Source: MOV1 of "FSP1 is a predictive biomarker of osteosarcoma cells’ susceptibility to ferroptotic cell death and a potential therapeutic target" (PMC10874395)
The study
The authors compare three human osteosarcoma lines, U2OS, MG63 and HOS, in their response to ferroptosis (an iron-dependent cell death driven by lipid peroxides). They also compare the lines' expression of epithelial-mesenchymal transition markers, their migration and their invasion.

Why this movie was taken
It is one of six wound-healing movies (MOV1-6) of the three lines. Cells were grown to full confluence in a 6-well plate and the layer was scratched through the centre with a p200 plastic tip. The gap was then filmed on a THUNDER 3D Cell Imager; the methods give 24 h at 30 min intervals, but this file has only about 16 frames, so its exact interval and span are unsure. The image is a single greyscale transmitted-light view with no fluorescent marker; no drug treatment is described for this assay. There is no printed clock, scale bar or label. The line is probably U2OS, judging from the order in which the lines are listed, but the caption does not say.

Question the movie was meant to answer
How do the cells at the two edges of the scratch behave over time, and how does the cell-free area change?

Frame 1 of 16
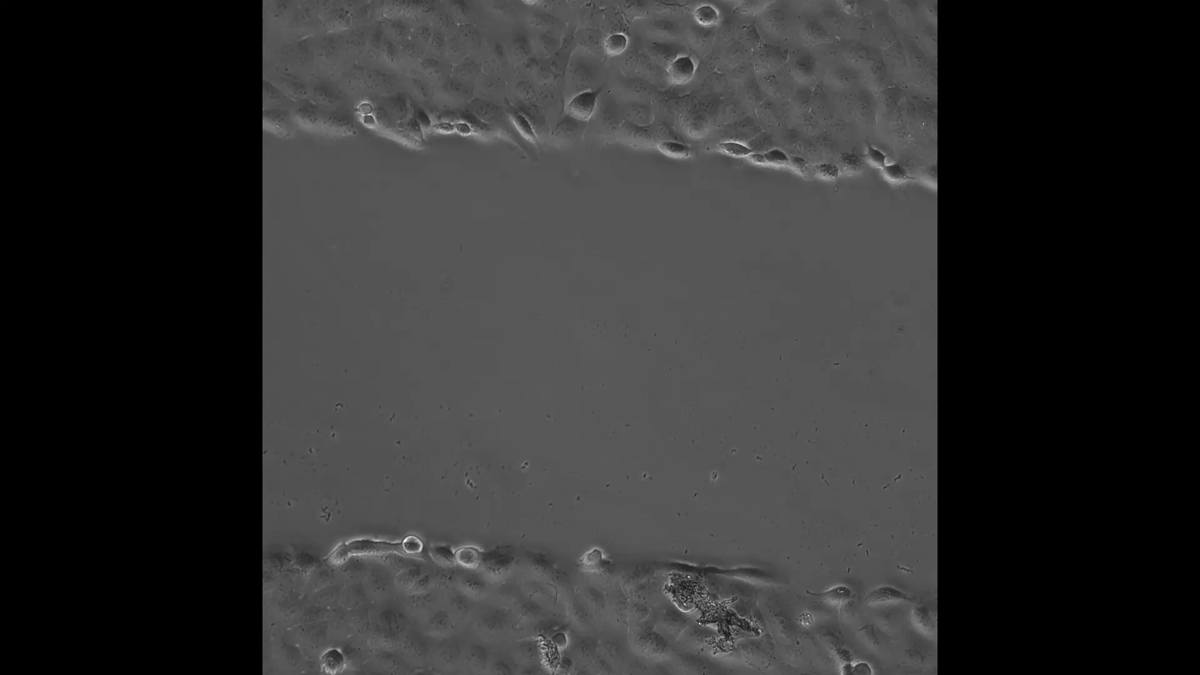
Two confluent sheets of human osteosarcoma cells, probably U2OS, face each other across a strip that the pipette tip has scraped clear. In other scratch assays, losing neighbours on one side frees edge cells to polarise: Rac and Cdc42 signalling drives Arp2/3-based actin assembly into lamellipodia, integrin adhesions grip the exposed substrate, and myosin II contraction pulls the cell body forward. Cells behind may follow as a connected sheet or break away singly, as mesenchymal-type cells often do. The movie asks how these edges advance and how fast the bare area shrinks; division could also contribute, since no drug blocking it is described.

At present the sheets look freshly wounded and not yet migrating. The interior cells are flat and tightly packed, while many edge cells are narrow, thick and phase-bright, lying along the cut rather than pointing into it, as expected if tearing made them retract. No broad lamellipodia reach into the gap, and no cells occupy it. The granular clump by the lower edge is probably scraped, dead cell material, and the small particles on the cleared substrate are probably debris too. The round, bright cells within the sheets could be in mitosis or loosely attached and damaged; one frame cannot separate these.

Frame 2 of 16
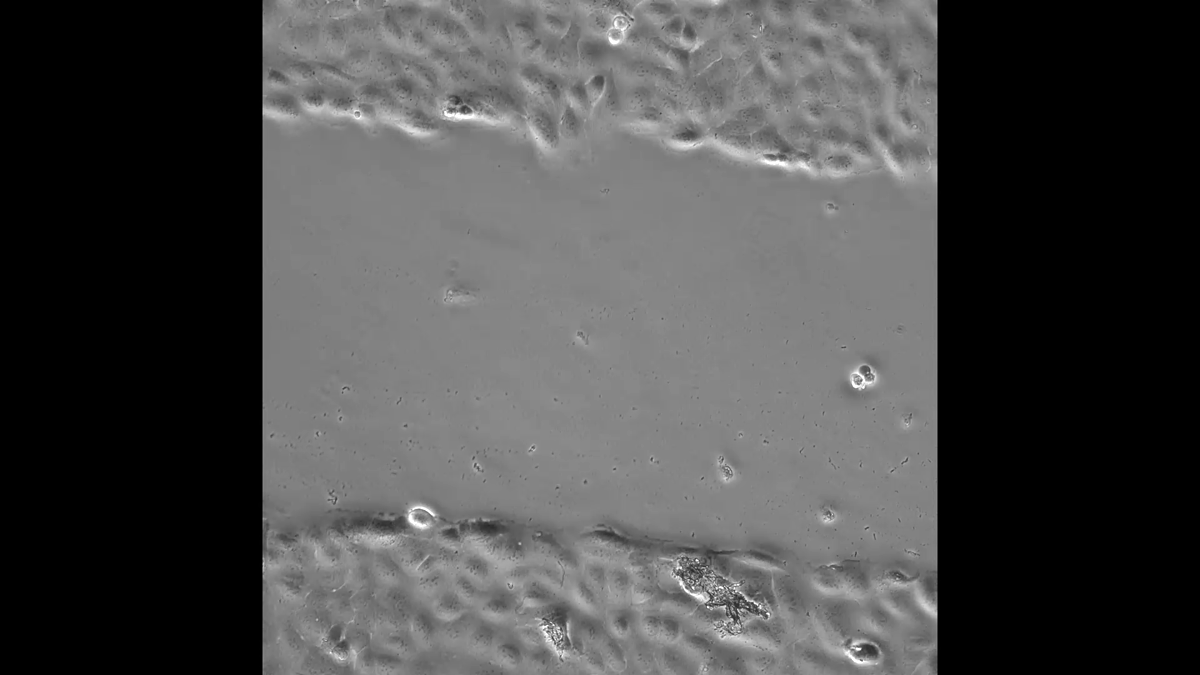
The edge cells are recovering from the tear and respreading, and the first signs of polarisation toward the bare substrate are appearing. Measured against particles stuck to the plastic, both margins have moved in only slightly, because the whole field shifted between frames. Along the upper margin most of the narrow, bright cells are gone or have broadened. Near its middle, elongated cells now point into the gap and carry thin, faint fronts, probably actin-driven lamellipodia. The lower margin has gained a little on one side and hardly moved beside the clump, so the advance is uneven but still sheet-like.

Several round cells within the upper sheet have flattened or disappeared. A close pair near the former position of one may be its daughters, but the interval is too long to trace them, and detachment is possible for others. The bright trio newly present in the gap appeared far from either edge with no trail of cells, so these are probably loose cells or debris that settled there, not migrants.

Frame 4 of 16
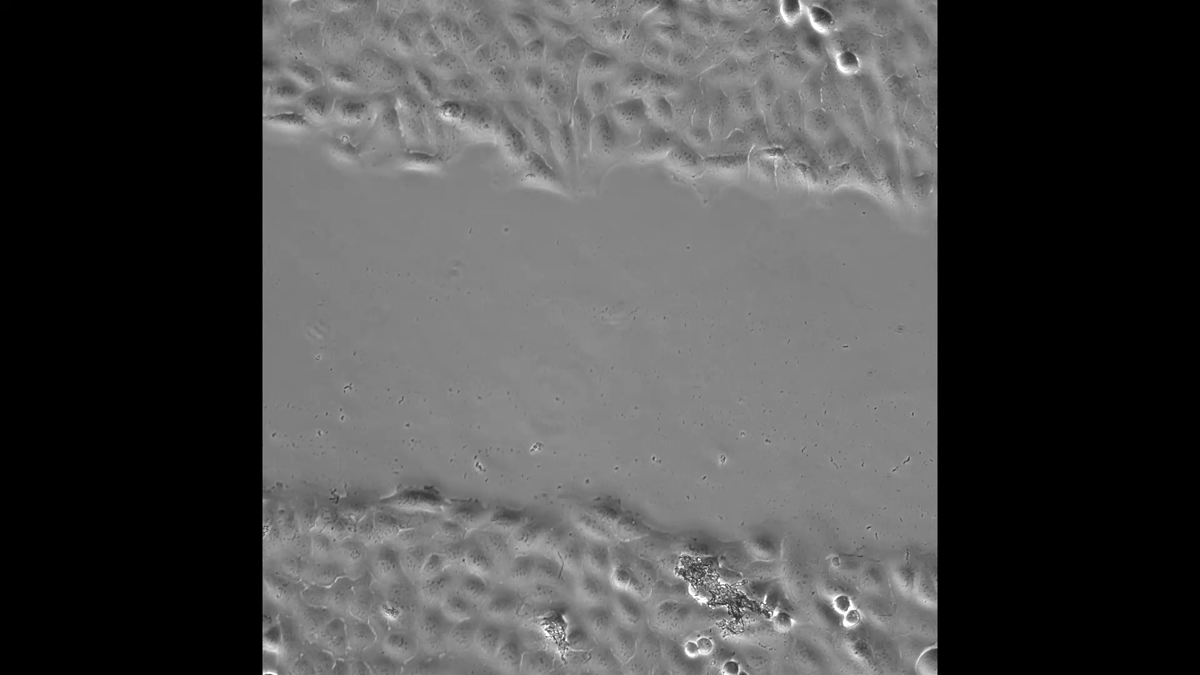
Both sheets have moved from respreading into collective migration. Against particles still stuck to the plastic, each margin has advanced over both steps, and the gap is narrower by roughly a tenth, or about a sixth since the scratch. The upper sheet has gained more, and unevenly: pointed leading cells and thin lamellae project, with smooth concave stretches between them that suggest tension across the edge. Behind these points, files of cells have lengthened toward the gap, probably because leaders pull on followers through cell-cell contacts while the followers also crawl. No cell has clearly broken away.

At the lower margin, a rounded edge cell has become lens-shaped and then flattened into the front, as expected if it rebuilt adhesions to the substrate. Close pairs of equal round cells within the lower sheet are probably new daughters, so division may add cells behind the edge, although the front is advancing by cell movement. The trio in the gap has vanished, supporting its reading as loose material.

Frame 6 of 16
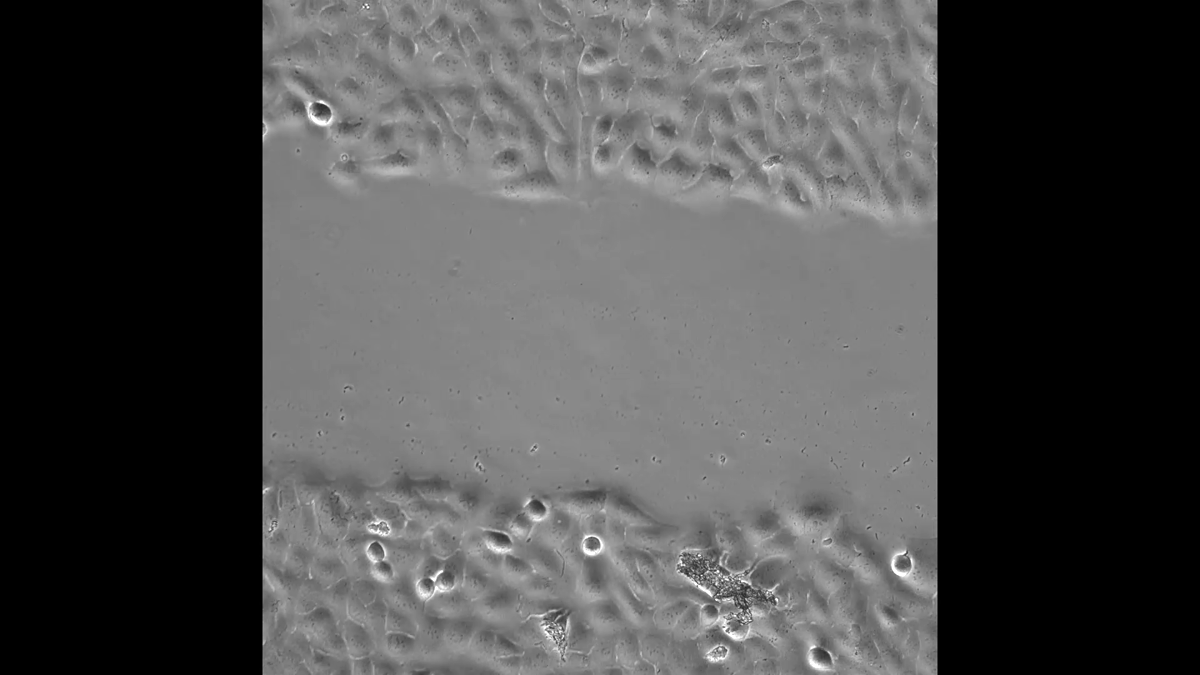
Both sheets keep advancing as connected fronts, and the upper margin is straightening: its recesses have filled while the foremost tip near the middle has barely moved. Cells flanking that tip have probably extended lamellipodia, and tension along the concave edges may help. The lower margin gains most beyond the clump, where a thick, broad-fronted cell now leads a bulge. The gap narrows by just under a further tenth, but the upper sheet's left end stalls beside a newly rounded cell, which may be exerting little traction. No cell has broken away.

Division is now clearer within a few cell rows of the edge. A bright, touching pair just behind the lower front was replaced by two flat neighbours, and a rounded, elongated cell near the upper front by two similar cells. These are probably daughters respreading, adding cells while crawling moves the margin. Granular, blebbed cells in the lower sheet may be dying, so not every bright cell is mitotic.

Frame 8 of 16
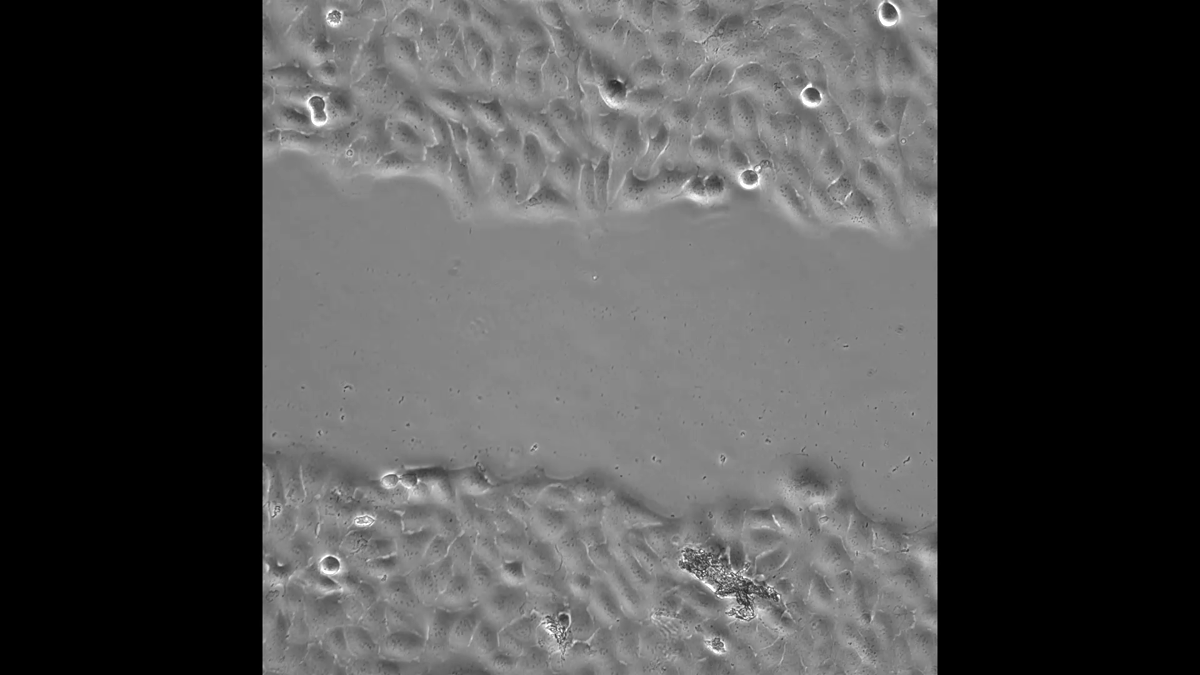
Both fronts keep crawling as connected sheets, and proliferation accompanies the advance without supplying an obvious push. The gap narrows by roughly another eighth; the lower front has reached a particle that stayed put on the plastic, so cells really are covering substrate. Left of the upper middle, cells have lengthened toward the gap behind a new protrusion, while the thick cell beyond the clump still leads its bulge. No cell has broken away.

Division near the edges probably slows them locally. An edge cell right of the upper middle thickened into a bright lens, then was replaced by two adjacent cells, and the margin there gained less than its neighbours, as expected if mitotic cells loosen adhesions and lose traction. In the lower sheet, a round cell gave way to a touching pair that then flattened, probably two daughters. The stalled upper-left end is moving again, although its rounded cells changed too fast to trace.

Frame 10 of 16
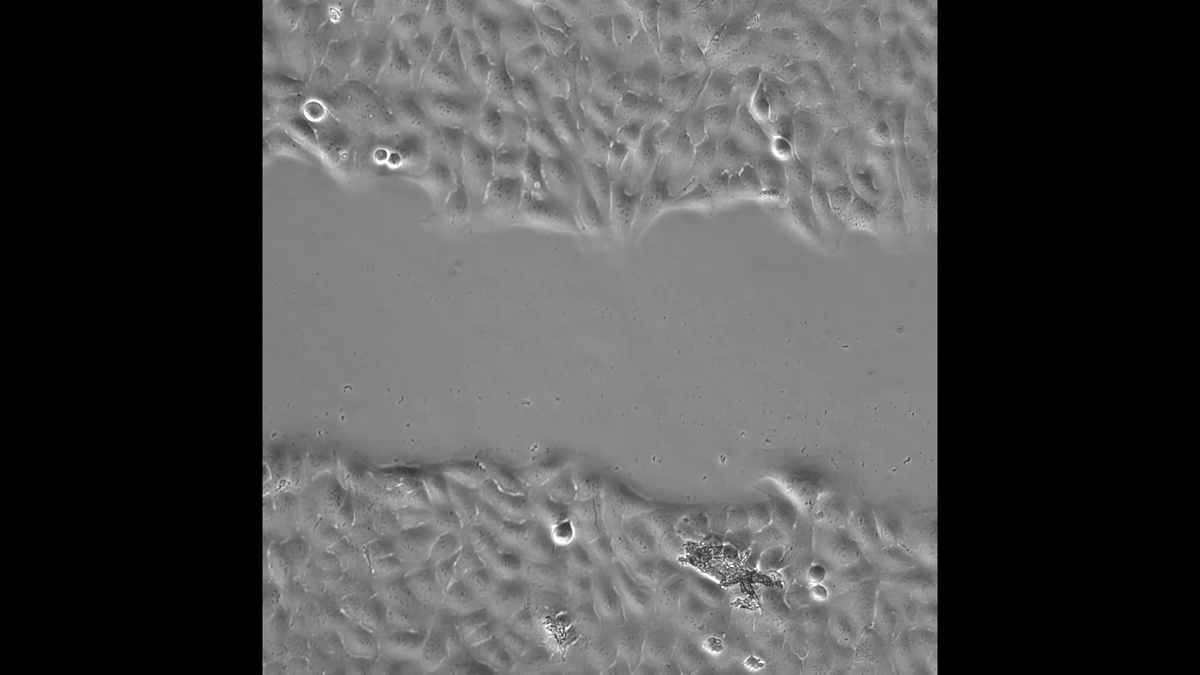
Leading cells and the flanks of the gap are now advancing at different rates, and closure slows: both sheets stay connected, but the gap narrows by only about a sixteenth. At the upper middle, elongated cells converge on a tip that pushes forward with a thin lamella. The margin beside it, where edge cells had divided, scarcely moved and became a smooth, bright arc between two leading points. Tension along an actomyosin-rich edge could explain that shape, together with weak traction while the daughters readhere; other epithelia tend to crawl at convex edges and contract purse-string-like at concave ones (PMC12527913).

The lower front is evening out. The thick bulge leader has nearly stopped, its neighbours are catching up, and the recess above the clump is filling. A round cell and a touching pair appeared there and had gone one frame later, leaving flat cells behind the advancing margin, as expected if daughters respread quickly. Two bright pairs deeper in the sheet flattened similarly, so division continues well behind the edge.

The upper-left end, which I said was moving again, gained little beside rounded cells, so its recovery was not sustained.

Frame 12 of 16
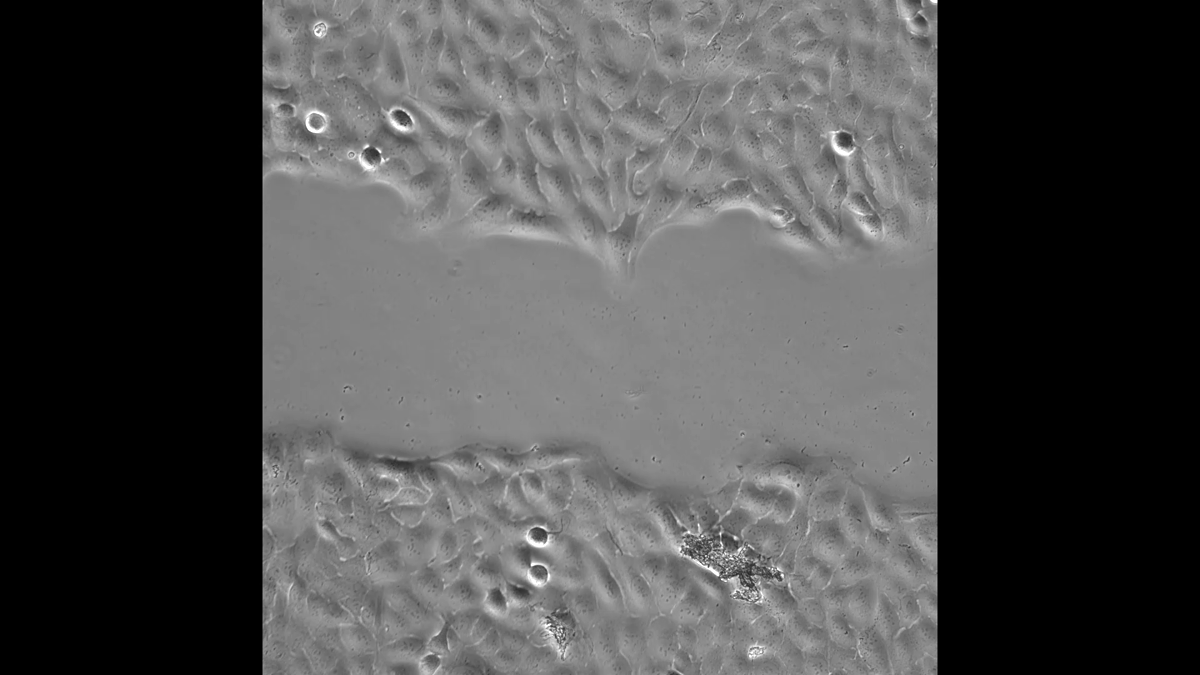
The upper sheet is increasingly led by one site while the lower front evens out, and the gap narrows by roughly another tenth. At the upper middle, the converging leaders have drawn into a sharp, elongated point that gained more than any other stretch of that margin. Its thin lamella probably pulls on substrate adhesions. The arc beside it has hardly moved, so traction is probably concentrated at the point while tension may hold the arc. The leader stays joined to the sheet: its granular body tapers back into a dense triangle wedged between the followers.

Below, the thick bulge leader has spread, and its neighbours now share a broader front that has filled much of the recess by the clump.

Division continues: behind the upper right edge, a touching pair became two lens-shaped neighbours, probably daughters respreading. At the upper left, the far end crept forward, but the stretch nearby stalled again. One bright sphere there persisted through both steps, so it may be a detached or dying cell rather than mitotic.

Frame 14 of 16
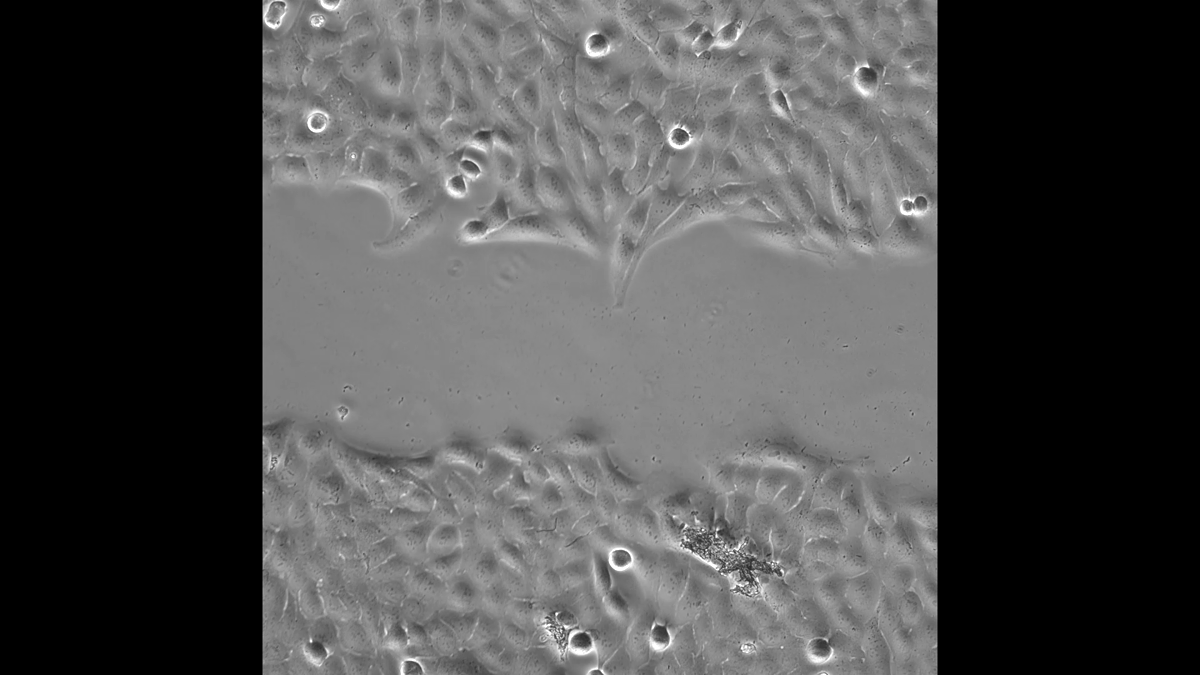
The upper sheet's leader probably divides without the sheet giving up the point. Its body rounds and becomes a bright, touching pair one frame later, while a slender process still reaches into the gap. That process lines up with the edge of the cell on its right, so it is probably the neighbour's, although the leader's own retained adhesion is possible. By now the pair is gone and elongated cells, probably including the daughters, fill a point that has gained further ground.

Both sheets keep advancing and the gap narrows by just under a tenth. The previously stalled arc beside the point is finally moving, perhaps because its daughters have regained traction. Along the lower front, several cells push out separate broad lobes, while a shallow bay between leaders lags.

Left of the point, rounded and lens-shaped cells, probably recent division products, flank a new notch, suggesting that rounding loosened the edge. Beyond it, a crescent-shaped cell extends forward, deepening the arc behind it. The bright sphere at upper left still persists, favouring a dead or detached cell.

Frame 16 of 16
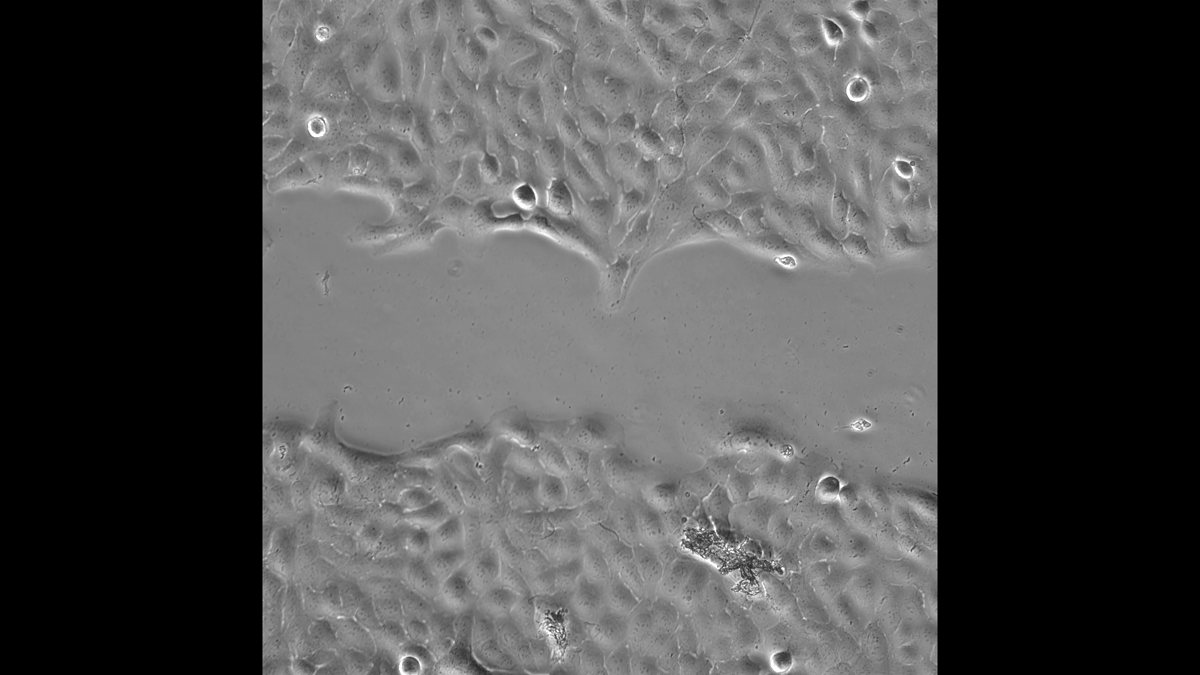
Both sheets are still closing the wound as connected fronts, but the lead has passed from the point to its flanks, and the gap narrows by slightly more than a tenth. The upper leader barely gains ground and broadens at its tip, while the arc on its right moves forward, as expected if cells there have regained traction. The notch left of the point fills within one frame, but the arc beside it then draws back slightly and thickens as two cells round up behind it, probably losing traction before division.

The crescent-shaped cell's body probably rounded, then gave way to two elongated neighbours, perhaps its daughters. Deeper in the sheet, a round cell became a three-lobed cluster that then gave way to flatter cells, which favours a three-way division over blebbing without proving it.

Along the lower front, lobes advance around a smooth, lagging bay, its concave edge probably under tension. Two small bright bodies, one on the upper margin and one in the gap, appear within a single frame without a trail, so they are probably loose debris. The wound ends open, with no cell seen breaking away: migration is collective, uneven and accompanied by division.

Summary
Osteosarcoma cells at a wound edge convert lost contact on one side into directed crawling. In other systems, actin-driven lamellipodia and substrate adhesions pull the edge forward while cell-cell contacts transmit force rearward. Times are frame numbers because the interval is uncertain (about 1.5 h per frame if 16 frames span 24 h; most rounded cells have respread by the next frame, so it probably exceeds the rounded phase of mitosis).

In frame 1, edge cells were narrow and bright, probably retracted by the scratch. By frame 2 they were respreading, and by frame 4 both sheets were migrating, with elongated upper cells behind pointed leaders. Through frames 6-10 both fronts advanced unevenly, slowing after frame 8. By frame 12, cells converged on one sharp upper leader flanked by smooth concave arcs. The leader probably divided around frames 13-14 while a process, its own or a neighbour's, stayed extended at its point. By frame 16 the point had slowed, its right-hand arc was advancing, and the lower front had broad lobes around a lagging bay. Rounded cells repeatedly gave way to flat pairs, so division accompanied migration.

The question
The movie answers this clearly for edge behaviour and partly for closure. Both edges advance as connected sheets led by shifting groups of cells, and none clearly breaks away (frames 4, 8, 12 and 16). The gap falls to about 80-87% of its starting width by frame 4, 65-72% by frame 8, 54-59% by frame 12 and 40-49% by frame 16, depending on how much faint lamella is counted, so the wound stays open. Measured against particles fixed to the plastic, the two sides contribute about equally. The loss falls from 4-5% of the starting width per frame up to frame 8 to just under 3% afterwards, if frames are evenly spaced. One field without firm timing, scale or confirmed line identity gives no speed or ranking of lines, and division's contribution is unmeasured. The companion MOV2, with similar cobblestone-like cells, also ends about half open with connected edges.

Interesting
First, smooth concave arcs form between leading points (frames 12 and 16). An actomyosin cable may hold them under tension; epithelia favour purse-string movement at concave edges and crawling at convex ones (PMC12527913). I am confident of the shape but only moderately of the cause; poor local traction could also explain it. Phalloidin and phospho-myosin staining, laser cuts along the arc and low-dose blebbistatin would test this.

Second, cells divide at the margin, where advance often stalls, yet the main point survived its leader's probable division (frames 13-14). Cells entering mitosis dismantle focal adhesions but keep small integrin sites in retraction fibres (PMC9106588), so rounding may weaken traction locally while a retained process, or more likely a neighbour, preserves the lead. Confidence is moderate for the stalls and low for inheritance of leadership. Faster imaging with nuclear and membrane markers, plus a division block, would separate these.

Third, the sheets stay cohesive although osteosarcoma cells are mesenchymal in origin. In companion MOV3-5, spindle-shaped cells leave the edge and cross the gap singly or in loose strands, so breakaway is visible in this assay when it happens. Cadherin contacts, perhaps the N-cadherin that U2OS expresses (PMC4891081), may link leaders to followers. I am confident of the cohesion, but the molecule is a guess. Junction staining, cadherin knockdown and sparse-culture tracking would test whether contacts or crowding keep cells together.

